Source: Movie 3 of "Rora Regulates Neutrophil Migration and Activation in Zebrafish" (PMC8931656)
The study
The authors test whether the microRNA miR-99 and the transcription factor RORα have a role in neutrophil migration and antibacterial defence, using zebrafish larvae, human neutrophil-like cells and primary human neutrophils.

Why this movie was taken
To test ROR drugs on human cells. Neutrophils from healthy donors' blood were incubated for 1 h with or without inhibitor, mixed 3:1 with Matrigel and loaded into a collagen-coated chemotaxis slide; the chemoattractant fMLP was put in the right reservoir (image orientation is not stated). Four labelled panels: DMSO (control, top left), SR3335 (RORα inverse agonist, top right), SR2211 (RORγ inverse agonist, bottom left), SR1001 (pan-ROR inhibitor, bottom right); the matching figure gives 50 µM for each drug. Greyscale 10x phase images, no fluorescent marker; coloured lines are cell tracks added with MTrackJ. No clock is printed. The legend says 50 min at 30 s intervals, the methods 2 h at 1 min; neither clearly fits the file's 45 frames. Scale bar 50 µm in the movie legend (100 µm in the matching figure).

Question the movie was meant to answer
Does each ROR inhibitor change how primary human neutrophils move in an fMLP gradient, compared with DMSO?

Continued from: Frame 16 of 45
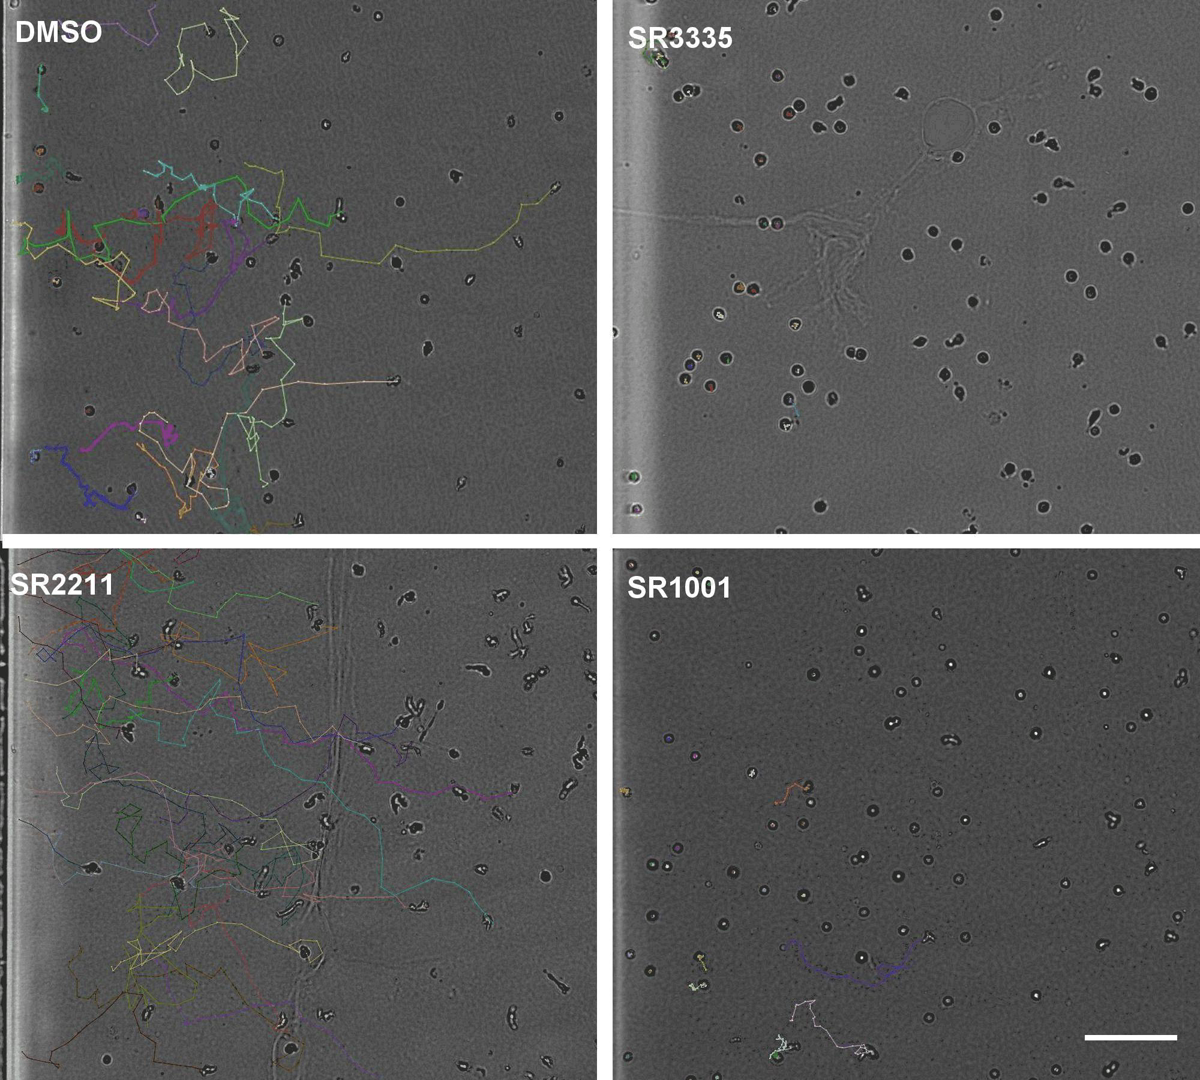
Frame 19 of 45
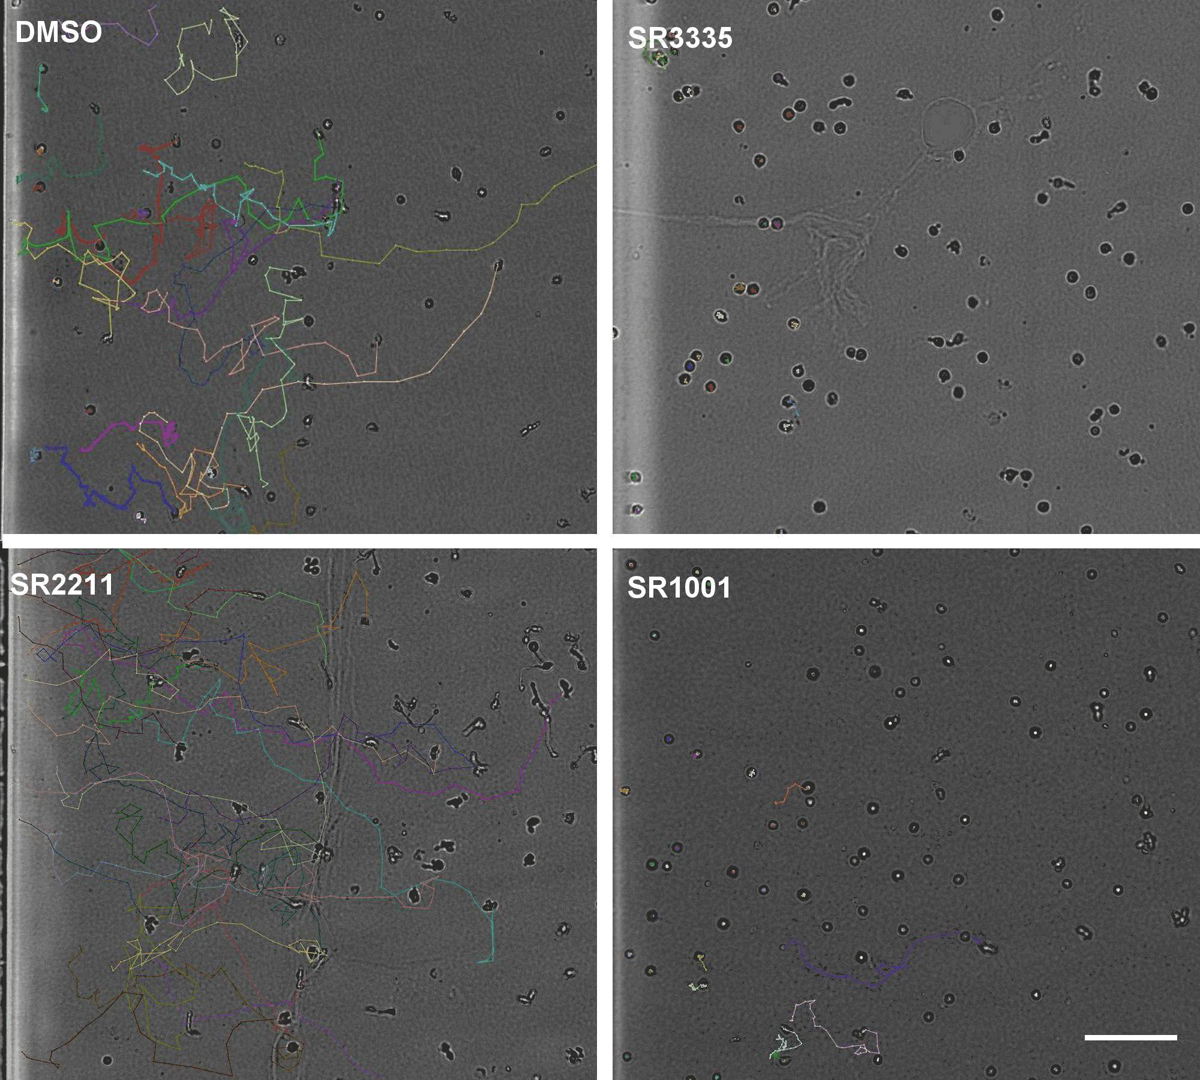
Some control neutrophils now keep crawling while turning gradually, so polarity can persist even as the heading shifts. One DMSO runner leaves the field inward, and another curves from an inward course to one along the chamber edge. A third also turns along the edge, and other tracked cells then reach the spot it had just crossed. Local attraction through LTB4 could explain this, but so could a shared gradient or chance.

SR2211-treated neutrophils bend too. Beyond the matrix fold, one heads toward a group of elongated cells and another turns along the edge. Several bodies there look thin and branched, either stretched single cells or cells in contact. Such turns weaken the case for steering along one fixed inward axis.

SR3335-treated neutrophils mostly hold position. A few untracked ones lengthen or appear to shift by about a cell width, so my "no ground gained" may be too absolute. In SR1001, one tracked cell makes a clear inward run among stationary neighbours, again showing incomplete inhibition.

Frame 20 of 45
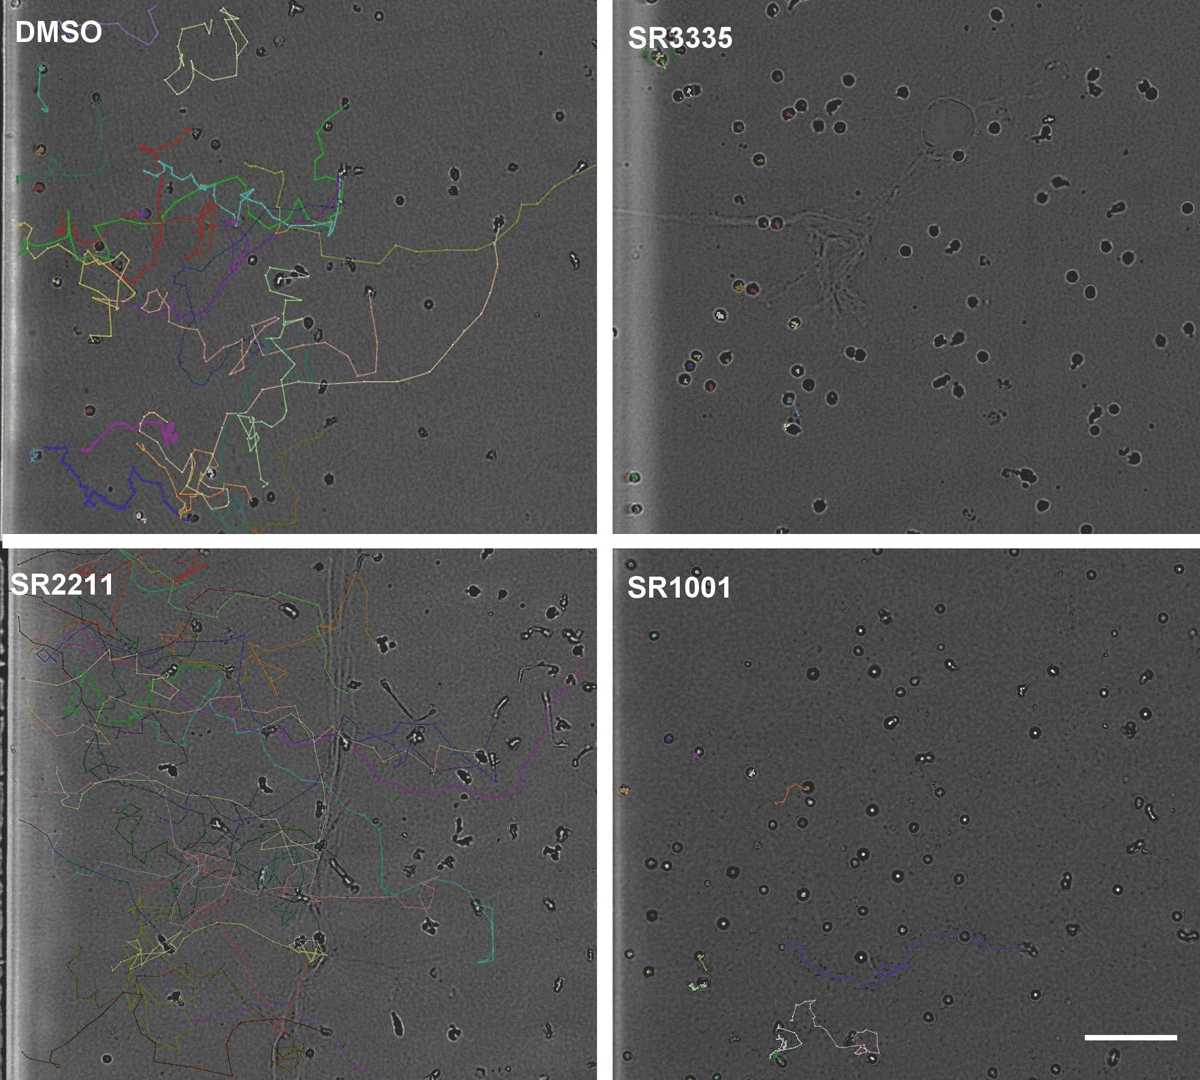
Several control neutrophils now head the same way along the chamber edge. The curved runner, the cell that had just turned, and a third cell further back all step in that sense, and a fourth does so while also moving inward. Nearby round cells stay put, so the gel is not simply drifting. A shared cue is probable, but a tilted or changing fMLP gradient, relay signals or chance would all fit. The curved runner crosses the earlier runner's path instead of following it, which argues against trail-following.

SR2211-treated neutrophils remain strongly polarised: several are stretched into thin bodies with a wider end, and the group beyond the matrix fold rearranges.

In SR3335, focus and contrast shift, but one tapered cell shortens, another lengthens, and one tracked cell shifts about half a cell width. Their cortex probably stays active without sustained travel.

In SR1001, the inward runner advances again while another tracked cell loops back. Several untracked elongated cells also shift, so polarity persists in a minority of roughly one cell in eight to one in five rather than in the tracked cells alone.

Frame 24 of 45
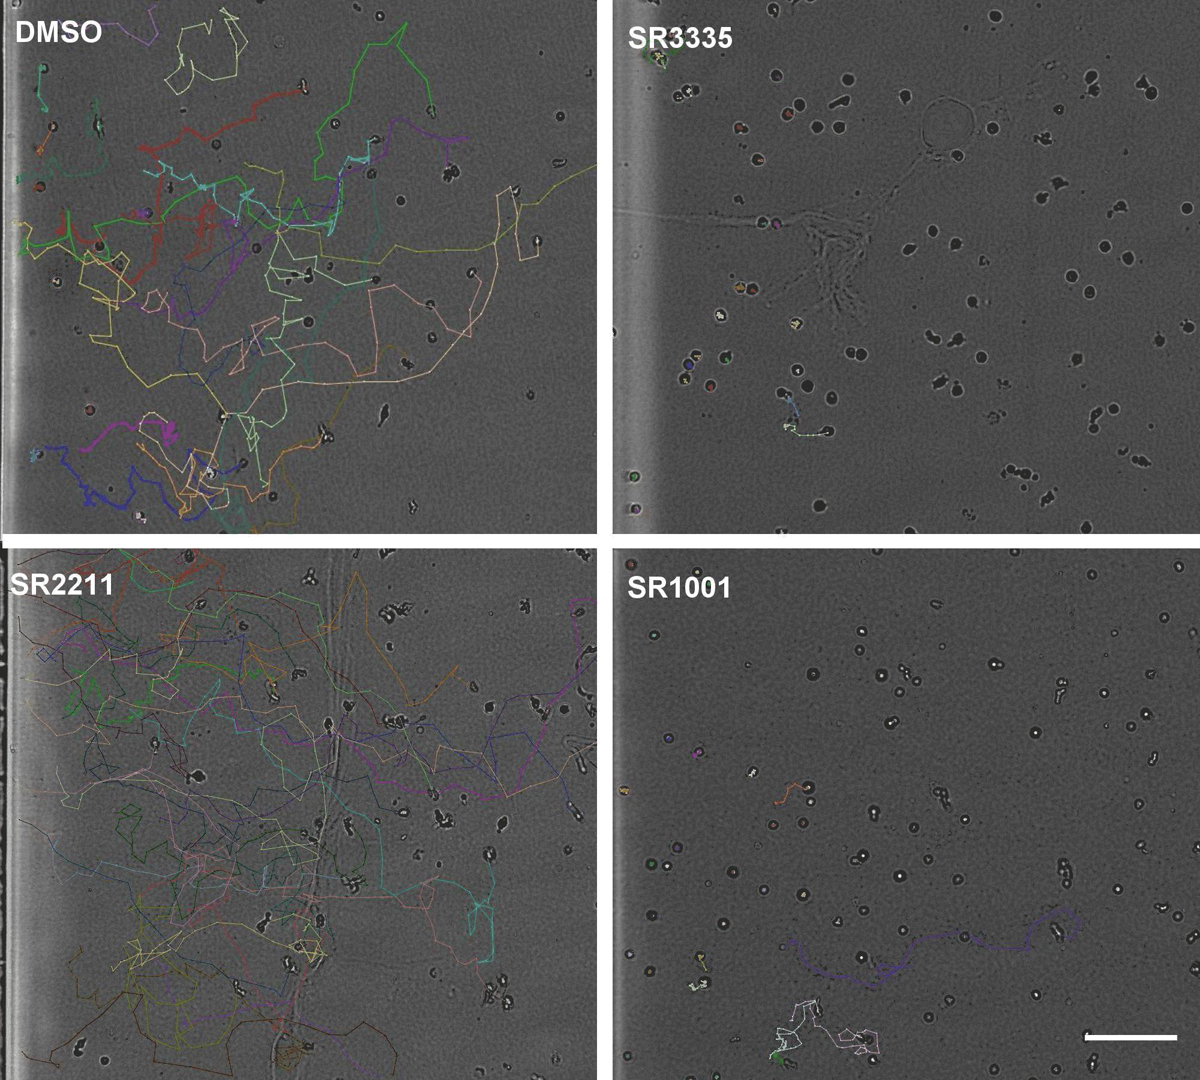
At least one SR3335-treated neutrophil can now polarise and crawl, so the drug's block is not absolute. A tracked cell that had lingered in place draws out into a pear shape and moves inward about two to three cell widths over three consecutive steps, while round neighbours keep their positions; gel drift is therefore unlikely. Small shifts are also commoner in this panel, at about one cell in eight per frame against one in twenty at the start. This corrects my view that these cells lack sustained travel. It probably reflects uneven drug sensitivity or partial inhibition, and argues against uniform toxicity. Other deforming SR3335 cells gain little ground.

The control cells' shared heading along the chamber edge was brief. One runner reverses, the curved runner makes a U-turn, and several others step inward, so any fMLP steering remains loose.

SR2211-treated neutrophils still advance, loop and reshape; their long, thin bodies beyond the matrix fold become fewer as cells regroup, and few cells now remain near the chamber edge. In SR1001, the long-tracked runner advances, then bends back. Untracked elongated cells also travel, about a fifth of the panel with the runner, while most stay round and still.

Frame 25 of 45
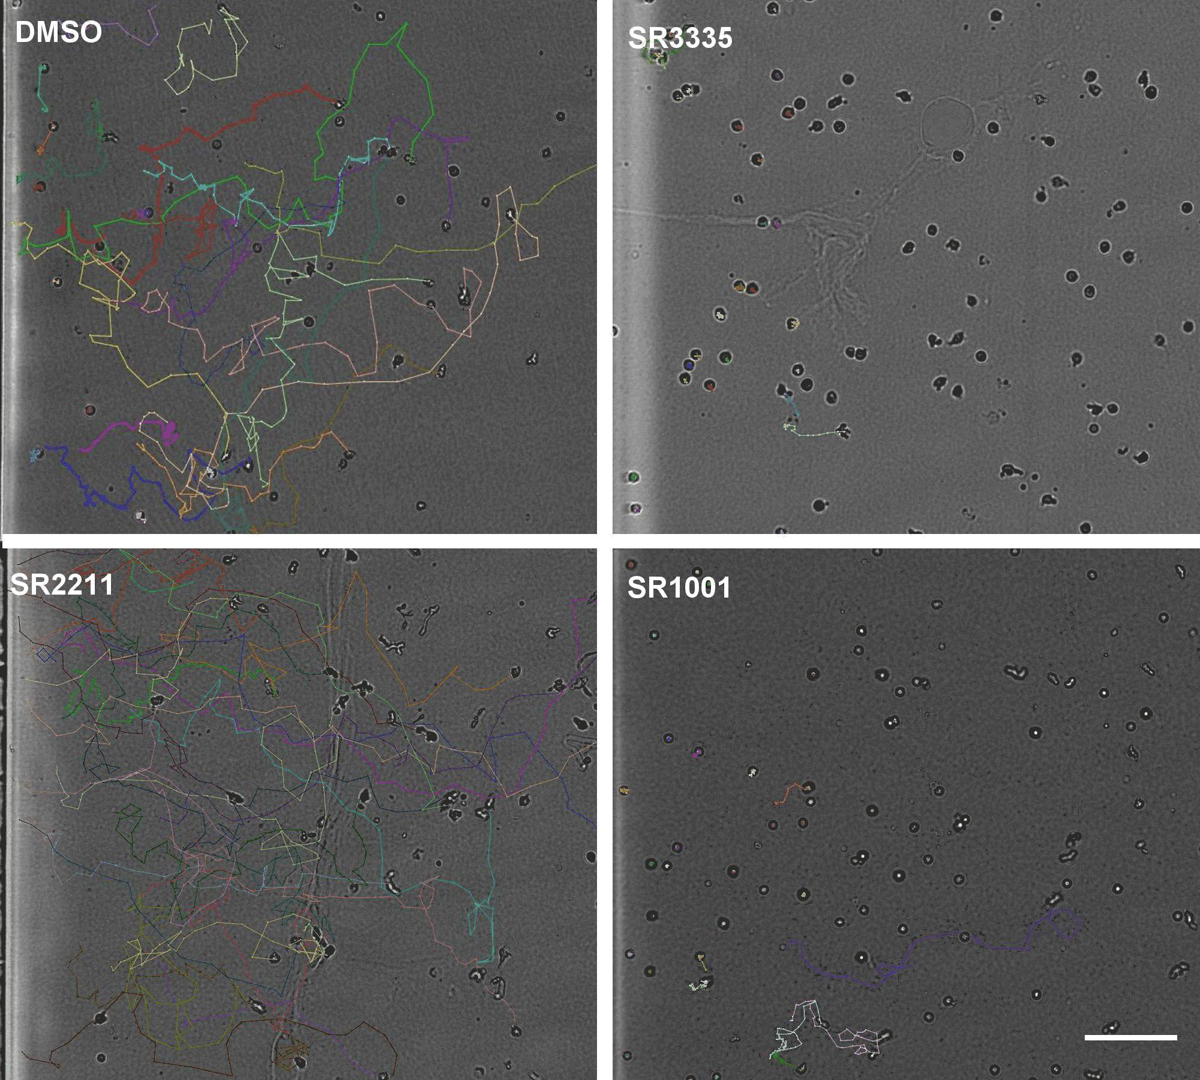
The crawling SR3335-treated neutrophil keeps going for a further step of about one cell width in the same inward direction, while its round neighbours stay put. As it moves, its smooth pear-like outline breaks up into several lobes. Its front is probably splitting into competing protrusions, as often happens when amoeboid cells explore or turn, though early blebbing could look similar. This strengthens the view that the machinery for polarity remains usable in at least one treated cell. Most other SR3335 cells only deform in place.

Control cells still disagree on heading: some step inward, while the cell that made the U-turn keeps backtracking and another runs along the chamber edge. In SR2211, one tracked cell beyond the matrix fold makes a long step along the edge toward a spot where several cells now gather, and others have narrow bodies with wide ends. Local attraction is possible, but chance would also fit. In SR1001, the long-tracked runner turns again without going farther inward, and several untracked elongated cells also change place, but most neighbours remain round and still.

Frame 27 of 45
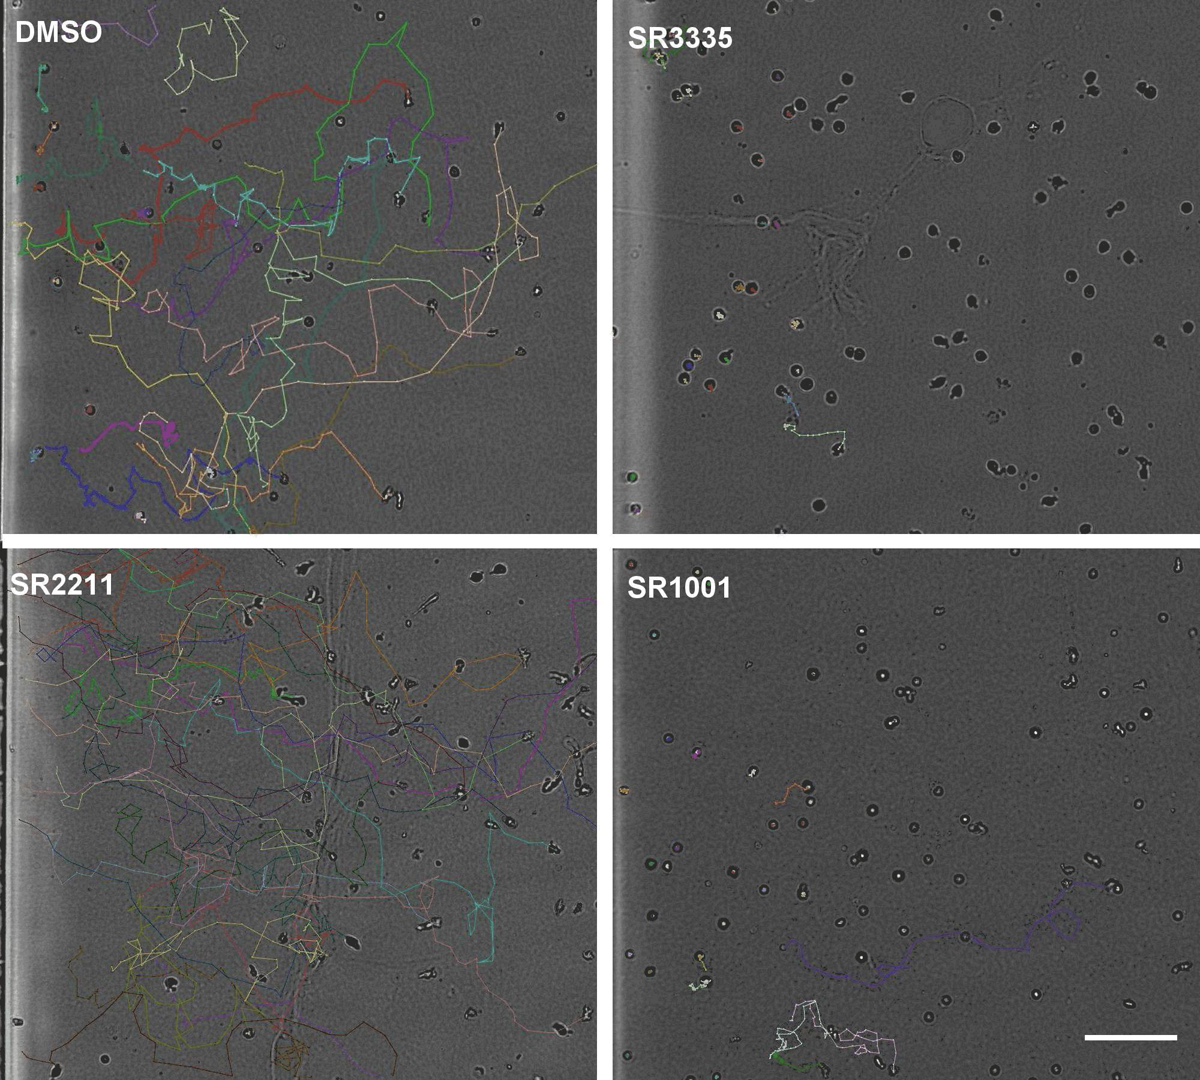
The crawling SR3335-treated neutrophil now turns sharply: it steps about one cell width along the chamber edge, then edges slightly backward, and its several lobes draw together into a more compact body. Competing protrusions at a split front, with one winning and the others retracting, would explain this better than early blebbing, though the winner cannot be seen directly. Its steering thus remains active, while most neighbours still hold position.

Control cells keep splitting their headings: one long-tracked cell makes two steps inward, while others run along the edge in opposite senses. Single steps therefore scatter, although the steps of the movie so far, taken together, lean inward; fMLP probably acts as a weak, averaged steer on strongly polarised cells.

In SR2211, the gathering beyond the matrix fold has largely dispersed and cells group elsewhere, so if local attraction drew them together, it did not hold them. In SR1001, the long-tracked runner resumes its inward course, so its recent turning was a pause rather than lost polarity. Other elongated cells crawl too, but most neighbours stay round and still.

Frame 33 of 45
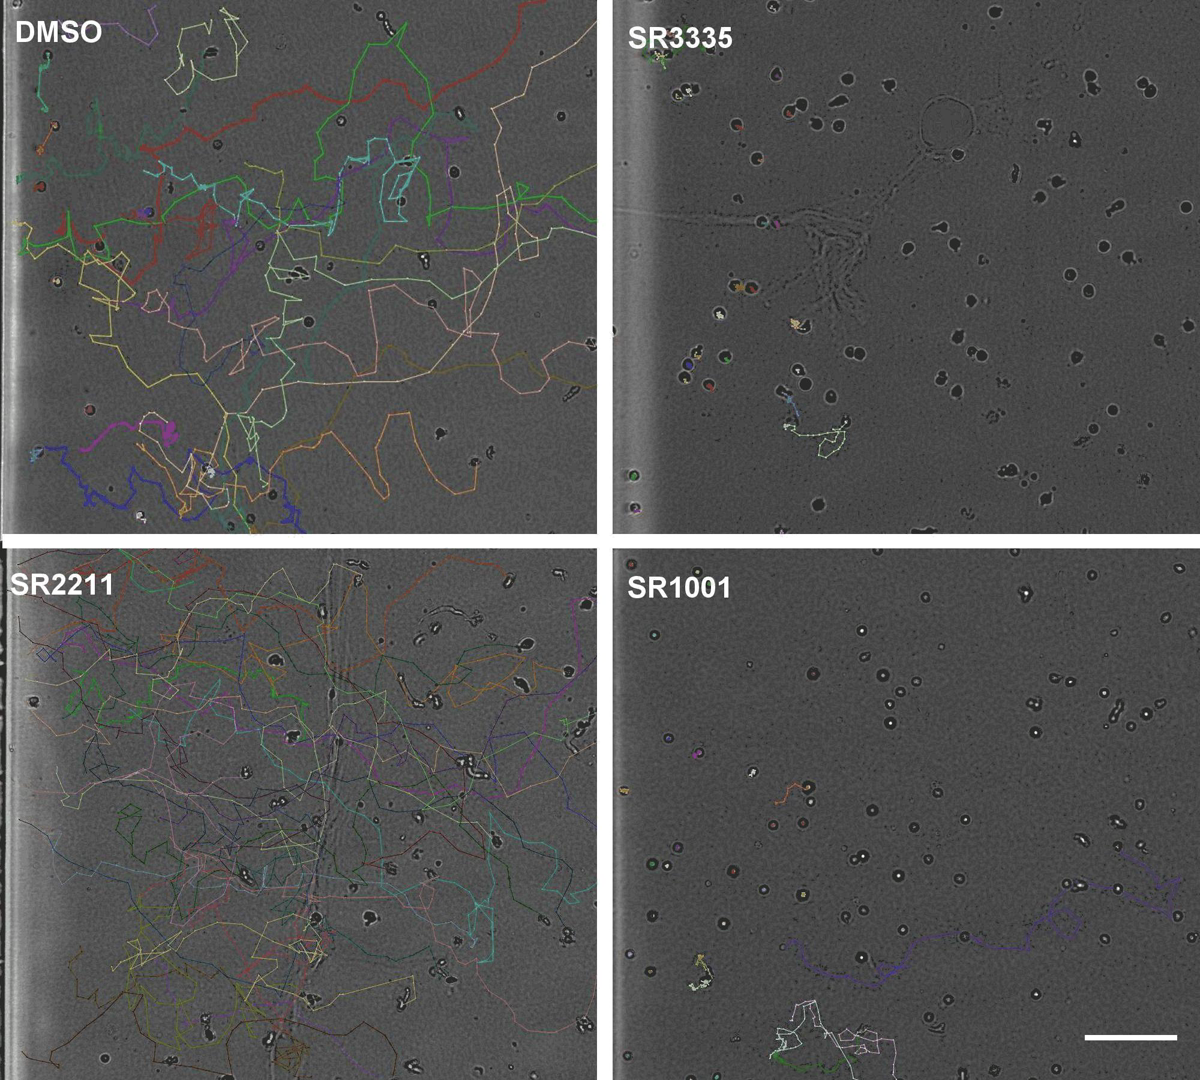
Control neutrophils now show a clear shared bias: about half a dozen long-tracked DMSO cells run inward and out of the field. Routes differ, with one cell turning back briefly before resuming and another swerving first, while others loop in place or zigzag along the chamber edge. Tracking began mostly near one edge, so inward exit alone would be expected even of random walkers. But among all moving DMSO cells in the middle of the field, with room to go either way, about 63% of steps so far have an inward component, and there is no matching bias along the edge. fMLP thus probably biases which fronts survive rather than fixing every step. The field empties as movers leave, to about half its starting number.

The crawling SR3335-treated neutrophil circles back over its own path and ends close to where it turned. Its locomotion persists, but its heading does not. A few untracked cells now shift by a cell width or more, while most round neighbours stay put.

In SR2211, cells keep crossing and regrouping around the fold, and the earlier cluster beyond it loosens. In SR1001, the long-tracked runner goes farther inward, then seems to bend back, and another tracked cell moves inward near the field's margin. With untracked elongated cells, they make up a motile minority of about one in six among still, round cells.

